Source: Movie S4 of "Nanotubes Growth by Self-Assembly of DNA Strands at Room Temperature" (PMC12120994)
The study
The authors work with five short synthetic DNA strands designed to pair into a repeating tile that can bind other tiles through sticky ends. They test how the mixture behaves at constant room temperature in a sodium chloride buffer without magnesium, in bulk and in cell-sized compartments. No living cells are involved.

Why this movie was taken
It covers the membrane-bound compartment. The five loose strands (500 nM each, with sucrose) were enclosed in giant unilamellar vesicles made of DOPC lipid, in a glucose outer solution, and kept at room temperature. One strand carries the dye Cy3, so the grey signal reports DNA, whether free or assembled. Fluorescence microscopy, 100x oil objective; single panel. The printed label gives days since encapsulation (Day 0 in the first frame, Day 4 in the last); frame interval is not stated. It is unsure whether the same vesicle is shown on different days. Scale bar 10 µm.

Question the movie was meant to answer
How is the labelled DNA distributed inside a vesicle at different days after encapsulation, and does it move?

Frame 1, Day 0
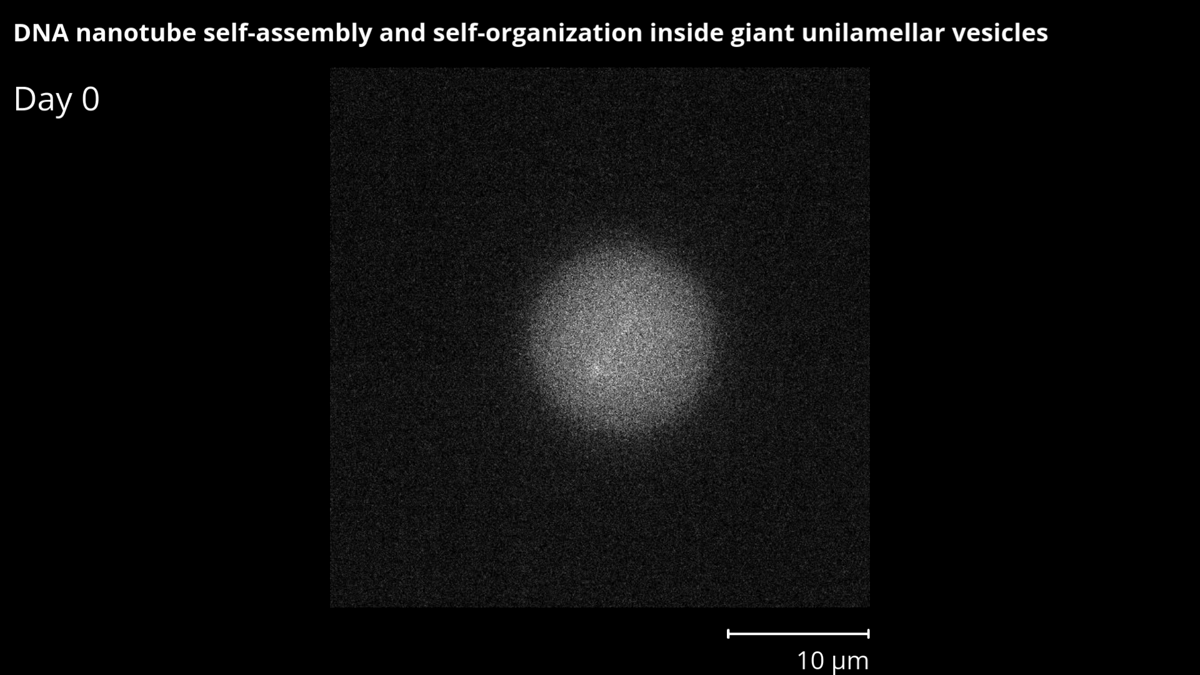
The vesicle is a closed test tube about 13 µm across: a DOPC bilayer holding five short DNA strands in salty sucrose. At 500 nM, a sphere this size should hold roughly 350,000 copies of each strand. The strands are designed to pair into a tile, whose sticky ends then bind other tiles; in related designs such tiles form lattices that close into tubes micrometres long, and the movie's title says nanotubes form here. Sodium must screen the repulsion between phosphate backbones, a job usually given to magnesium, and constant room temperature means mispaired strands get no heating step to free them. In other work, origami and tile structures do form this way in sodium chloride (PMC10656289). The experiment asks whether tubes still assemble over days, and how the enclosing membrane shapes the product.

At Day 0 most of the DNA is dispersed. Cy3 fills the lumen almost evenly, and no bright rim suggests binding to the membrane, as expected for a neutral lipid without divalent ions. The dark exterior shows that the bilayer retains the DNA. One small bright spot has a faint straight streak running about 4 µm from it, so a first tube, tilted through the focal plane, is probably already present. Cy3 cannot separate free strands from tiles or short oligomers, so more pairing may be hidden below the resolution limit.

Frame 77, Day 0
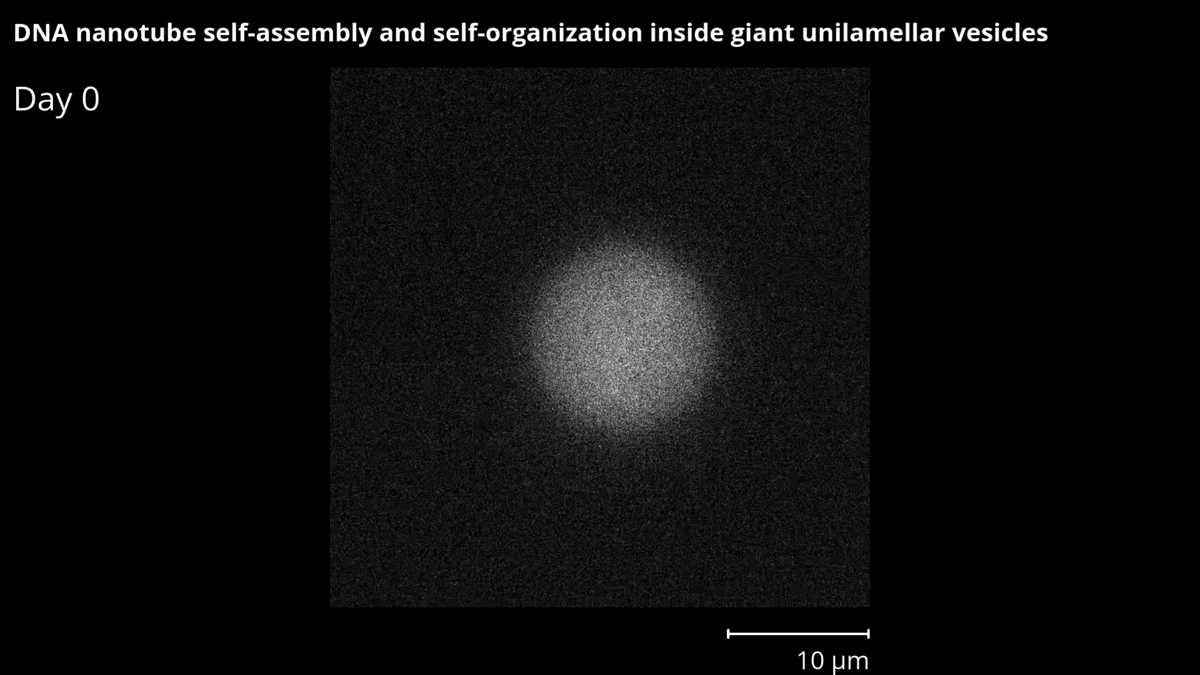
Most of the DNA stays dispersed and the lumen behaves as a simple fluid: Cy3 remains almost even from edge to edge, with no growing cluster or bright rim. Strands and tiles this small should cross the vesicle in about a second or less by diffusion, so they even out any local excess faster than slow assembly could build a visible pattern.

The bright spot loses its faint streak, shifts by about a micrometre, then blurs into the background; only broad hazy patches and weak specks follow. The assembly was therefore probably a short tube or small cluster carried out of focus by Brownian motion rather than something fixed to the membrane, though dissolution cannot be excluded. It did not seed visible growth here.

The lumen keeps a similar brightness and the outside stays dark, so the bilayer shows no obvious leak. These images show a vesicle at the start of assembly, with very little DNA in resolvable objects; pairing below the resolution limit remains possible.

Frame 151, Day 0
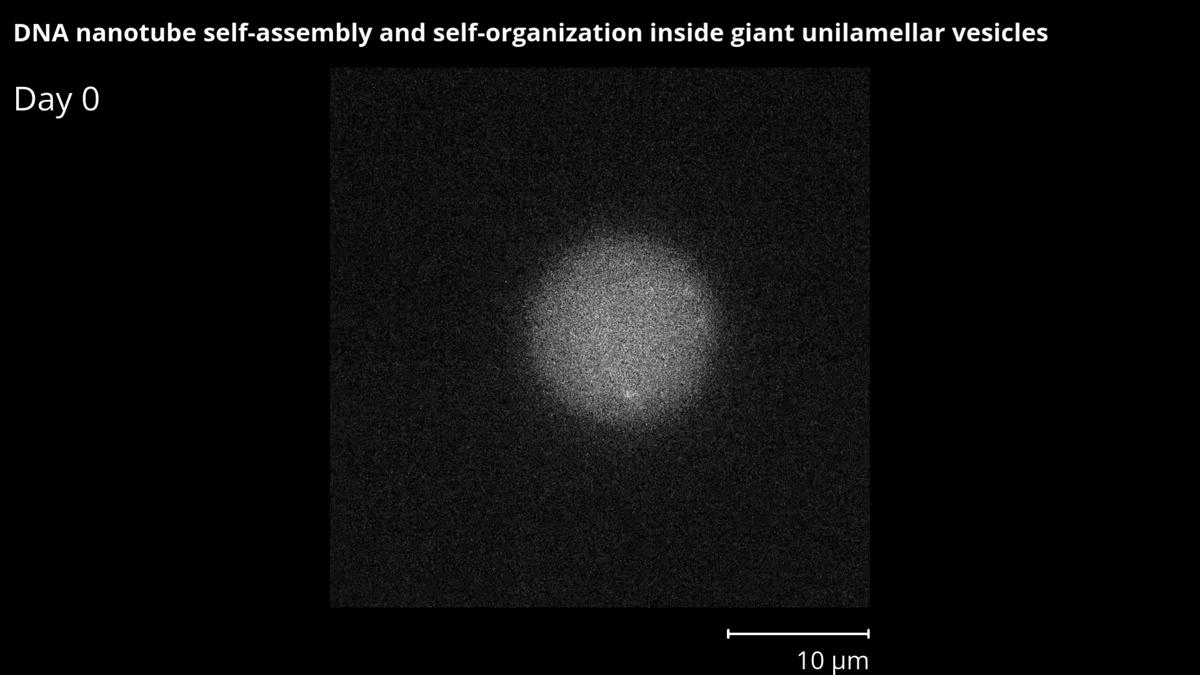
A small fraction of the DNA has already assembled into objects large enough to resolve, while most remains dispersed. A blurred patch near the vesicle wall sharpens into a short, slightly curved Cy3 filament about 3 µm long, and by the end only a compact spot lies in almost the same place. If these are one object, it probably tumbled from lying in the focal plane to pointing along the optical axis; coiling, or a separate cluster, is also possible. Fainter specks along another stretch of the wall sharpen and blur, as expected for small assemblies drifting through focus.

The blur that precedes the filament suggests it entered the focal plane already formed rather than growing there. A single tube this long would need roughly one or two thousand tiles, under 1% of the supply, which explains why the lumen has not dimmed. Its mobility suggests it is not firmly anchored to the membrane.

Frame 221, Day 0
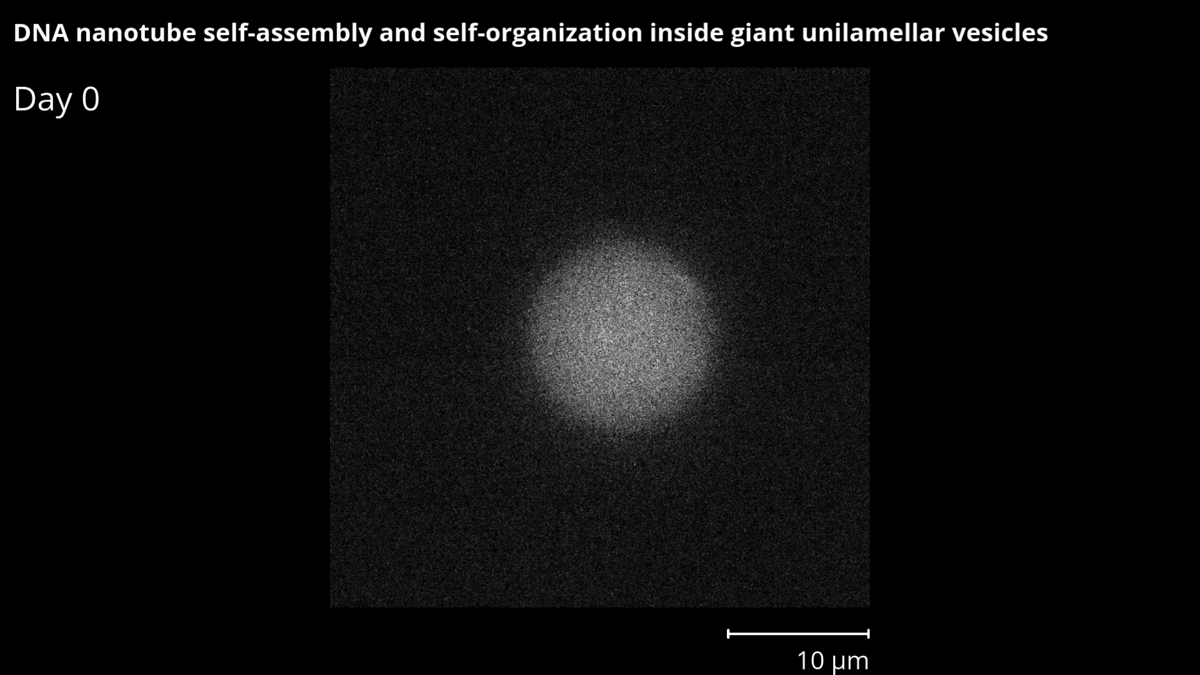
The few resolvable DNA assemblies keep moving through the focal plane. The compact spot near the wall brightens, becomes slightly elongated as it slides about 1 µm along the wall, then spreads into a fainter patch further on and disappears. Another small spot near a different part of the wall sharpens and fades, and in the last images a short filament about 2 µm long comes into focus close to that place. Blurring before loss fits Brownian motion out of focus better than bleaching, since the surrounding lumen keeps its brightness; disassembly cannot be excluded.

The slight elongation gives the tumbling tube I proposed a little support, but a cluster fits almost as well. The second site is clearer: a spot followed nearby by a short filament is what one tilting tube would give, although two objects could do the same. Both stay close to the wall while visible, perhaps because drag near a surface slows them or because they touch the bilayer weakly, but so few sightings cannot establish a preference. The even Cy3 signal shows that most DNA is still strands, tiles or short oligomers, with no net growth visible on Day 0.

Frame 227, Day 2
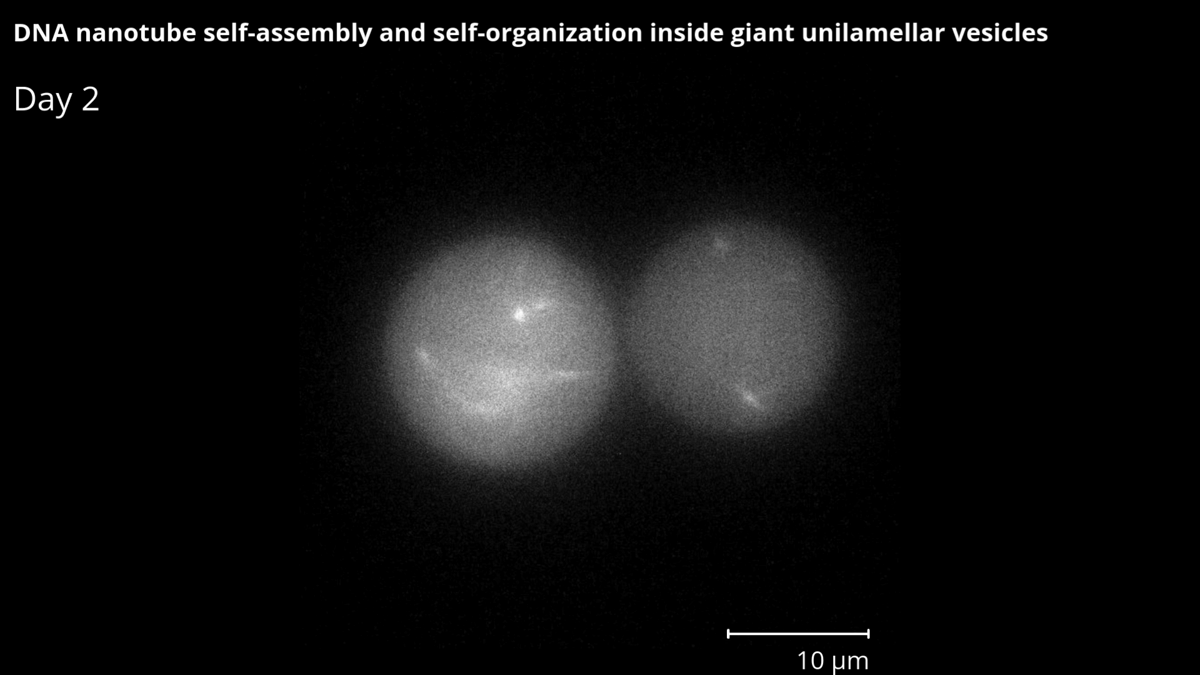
By Day 2 the DNA has assembled into several filaments, so the strands can form micrometre-long structures without a heating step or magnesium. These are almost certainly different vesicles, about 15 to 17 µm across, so they show what two days can produce rather than the growth of the Day 0 filament. In the larger vesicle, a bright spot has a tail 2 to 3 µm long, another filament runs toward the neighbouring vesicle, and a fainter curved strand reaches several micrometres inward from a bright end at the far wall. The haze around it is probably out-of-focus filaments. The spot could be a tube seen partly end-on, a cluster or a small bundle.

The other vesicle shows only a short rod and a faint speck in focus, and its lumen is about 40% dimmer, far more than its slightly smaller size would explain. It probably trapped less DNA, and nucleation, a rare event, may also have happened less often. Cy3 still fills both lumens, so much DNA probably remains as strands, tiles or oligomers. Neither membrane shows a bright rim. A single image cannot show whether the filaments move.

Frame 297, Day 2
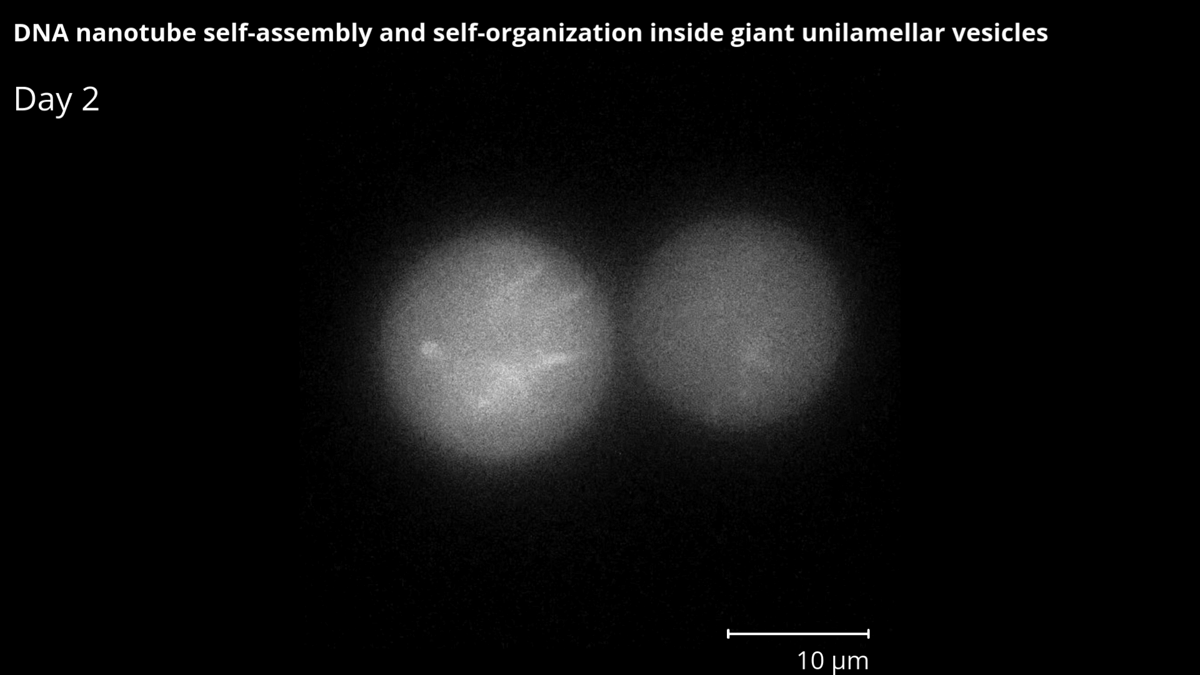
The DNA filaments are free to move: thermal motion tilts and shifts them while each vesicle stays round. In the larger vesicle, the bright spot and its tail come apart. The spot opens into a short rod that swings to a steeper angle and fades, while the tail persists beside it as a faint separate streak. So the pair was probably two tubes overlapping, with the brighter one first seen nearly end-on. At the far wall the curved strand's outer end shrinks to a compact bright spot, which then blurs, as a tube tilting along the optical axis would. The filament pointing toward the neighbouring vesicle rocks through about 20 degrees and ends about a micrometre from where it began, more than the vesicle itself drifts.

The longer assemblies stay in roughly the same region, whereas the smaller vesicle's rod shrinks to a faint spot and is lost. Rotational drag rises roughly with length cubed, so long tubes should turn slowly; entanglement or contact with the wall may also hold them. The central haze persists, probably tubes out of focus. Loss from view looks like defocus rather than disassembly, and no growth is evident.

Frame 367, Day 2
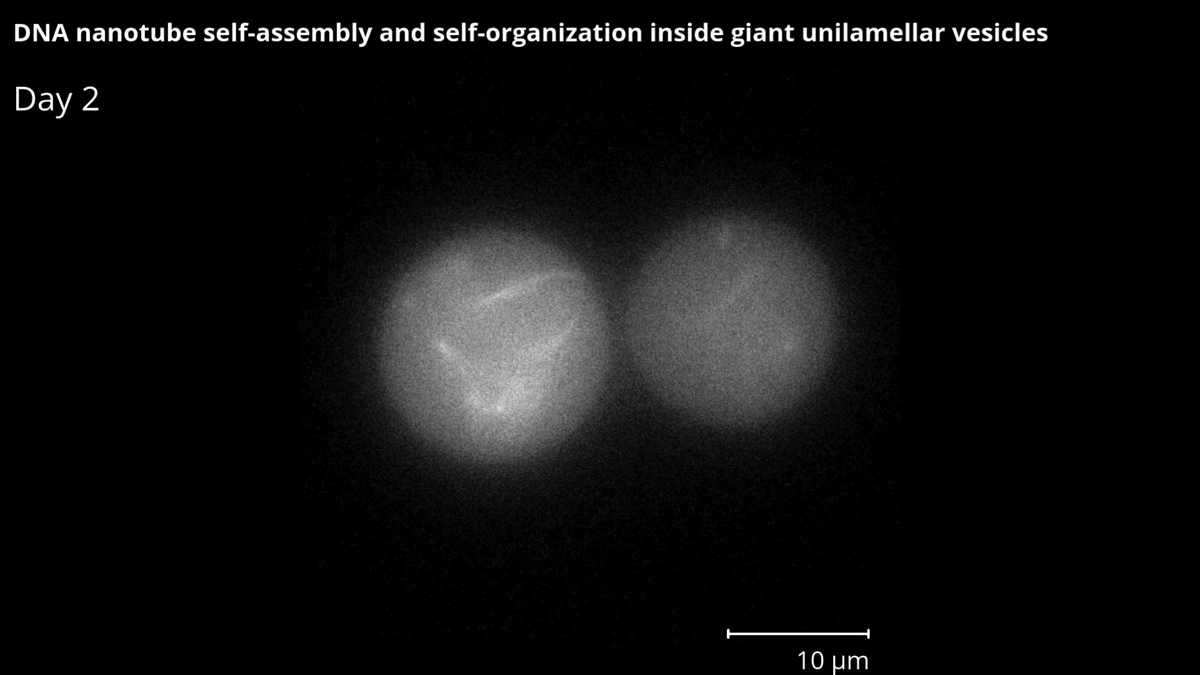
The larger vesicle holds a loose group of long DNA filaments that thermal motion keeps turning through the focal plane. The spot by its far wall opens into a filament about 6 µm long. The filament on the opposite side first shortens to a bright spot, then lengthens again at a much steeper angle, as a tube does when it swings toward the optical axis and back, so both now run into the hazy patch as a V. Near the neighbouring vesicle, two faint streaks give way to one filament about 8 µm long, bent slightly where it nears the wall. It probably rotated into focus, since it sharpens along its whole length over several images; two tubes joining end to end is less likely, because the streaks lay side by side.

The patch where the V meets stays bright while its arms move, which favours several tubes crossing or entangling there, perhaps bundled; overlap in depth could look the same. The bend could be thermal flexing or wall contact.

In the smaller vesicle, specks appear and a faint filament about 5 µm long emerges, so it too has made a long tube that had been out of focus. Both lumens keep their diffuse Cy3 signal, with no sign of net growth.

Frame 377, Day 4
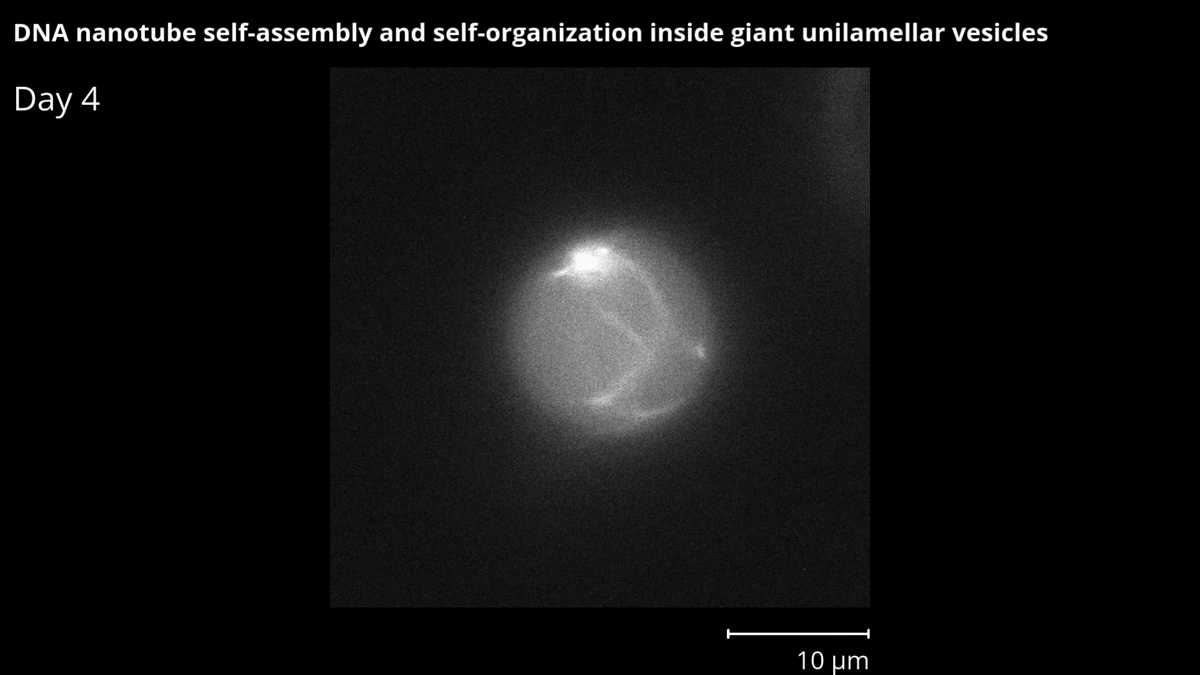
By Day 4 the DNA is organised as well as assembled: one bright mass about 3 µm across sits at the vesicle wall, with a short tail, while several long filaments spread through the rest and a small spot lies at another part of the wall. This vesicle, about 14.5 µm wide, is probably a different one, so the mass need not have grown from the Day 2 patch. It is probably many tubes entangled or bundled, perhaps joined through unpaired sticky ends or misfolded tiles; an aggregate trapped during encapsulation is also possible.

A filament arcs about 7 µm from the mass, and another follows the wall. Free tile tubes have a persistence length of 4 to 5 µm in other work (PMC8196065), so thermal energy alone can bend tubes this long into such arcs; the wall may add to the bending where a tube lies along it. The bent central filament, about 10 µm in total, turns too sharply for easy thermal flexing, suggesting two tubes meeting or a defect hinge.

Diffuse Cy3 remains, so assembly may still be incomplete, though out-of-focus tubes add to it.

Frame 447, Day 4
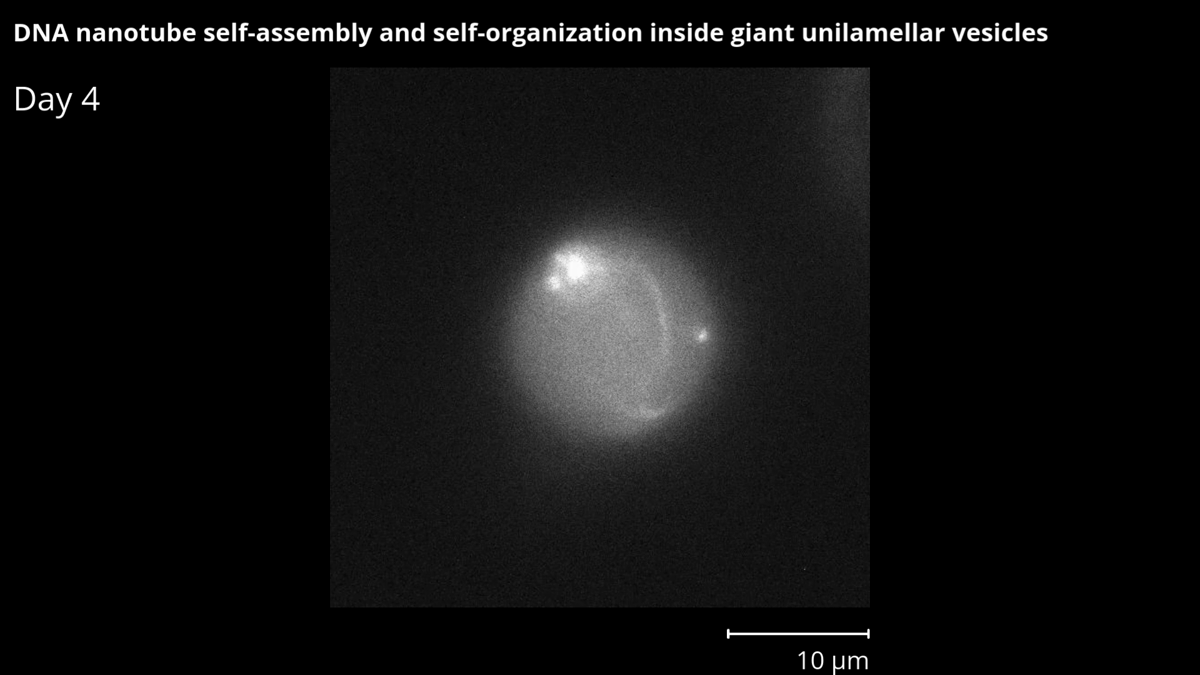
The DNA mass stays by the membrane while long filaments swing and flex beside it, so Day 4 organisation means crowding at one site, not a frozen network. The mass slides only about 1 µm along the wall, then turns to show a bright core with smaller lobes and no clear tail. It therefore looks like several bundles or clusters held loosely together, though poorly formed aggregate remains possible.

The sharp bend I described is probably two tubes overlapping rather than a hinge: one arm fades while the other swings independently toward the wall spot. An arc of roughly 10 µm then runs from near the mass toward the opposite wall. Its radius is about 4 µm, tighter than the vesicle's 7 µm, and it opens to nearly 7 µm by the end. A curve that changes this much from image to image, 2 to 3 µm inside the vesicle's outline, fits a free tube flexing thermally or an arc tilting in depth better than one moulded to the membrane. A shorter filament does stay along the wall throughout.

The wall spot briefly lengthens into a rod, so it is probably a tilting short tube. Diffuse Cy3 persists, without evident growth.

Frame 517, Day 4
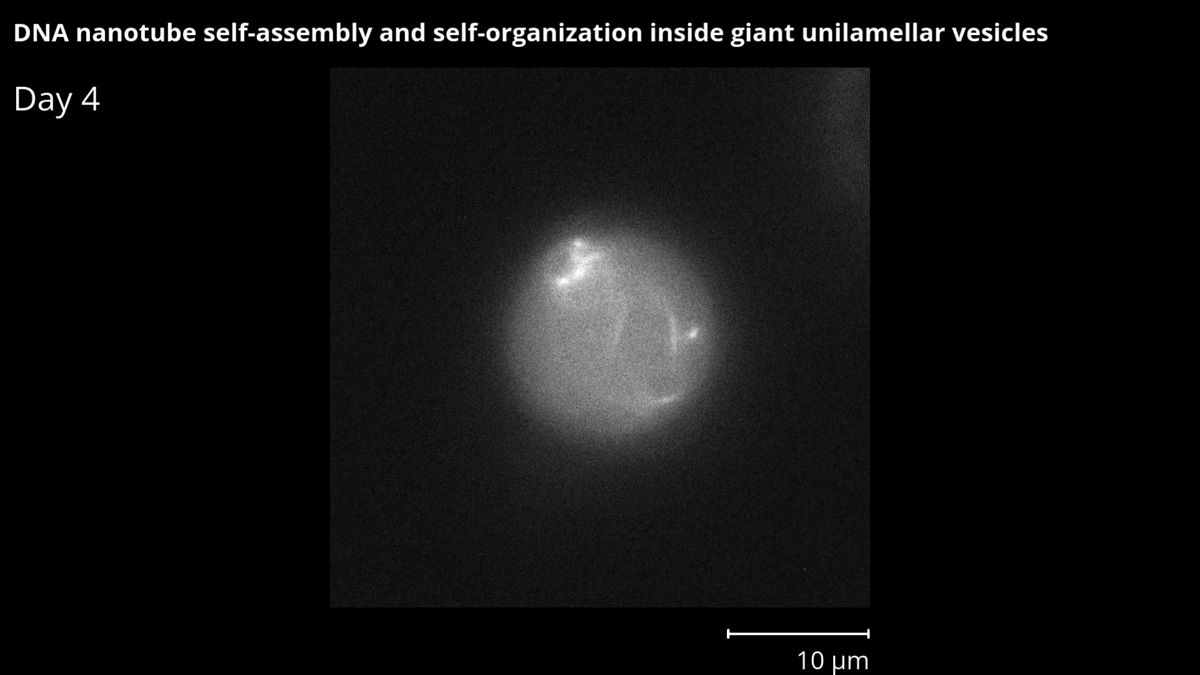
The bright DNA mass at the wall is mostly rods or bundles rather than a solid aggregate. Its compact core opens into a branched figure about 3.5 µm across, with separate bright arms, and a curved tail briefly extends along the membrane before shortening again. The mass probably rotates as its parts shift, so the missing tail was a matter of viewing angle. The arms outshine the single filaments, which suggests several tubes side by side, perhaps held by sticky ends or tangling. A faint rounded edge, 4 to 5 µm across, encloses the figure; it could be a looped tube, a small inner vesicle or out-of-focus light.

The long arc breaks up in view: its upper part stays visible first, then a lower stretch of about 4 µm. That fits a curved tube tilting through focus better than disassembly and regrowth, though two tubes could have made the arc. A second filament sharpens nearer the centre, almost parallel to it.

The wall spot wanders nearly 2 µm inward, lengthens into a rod touching the long filament, then separates in the last image, so no lasting attachment is seen. The diffuse Cy3 does not change, and the membrane stays round except for a slight shoulder beside the mass, which its glow may explain.

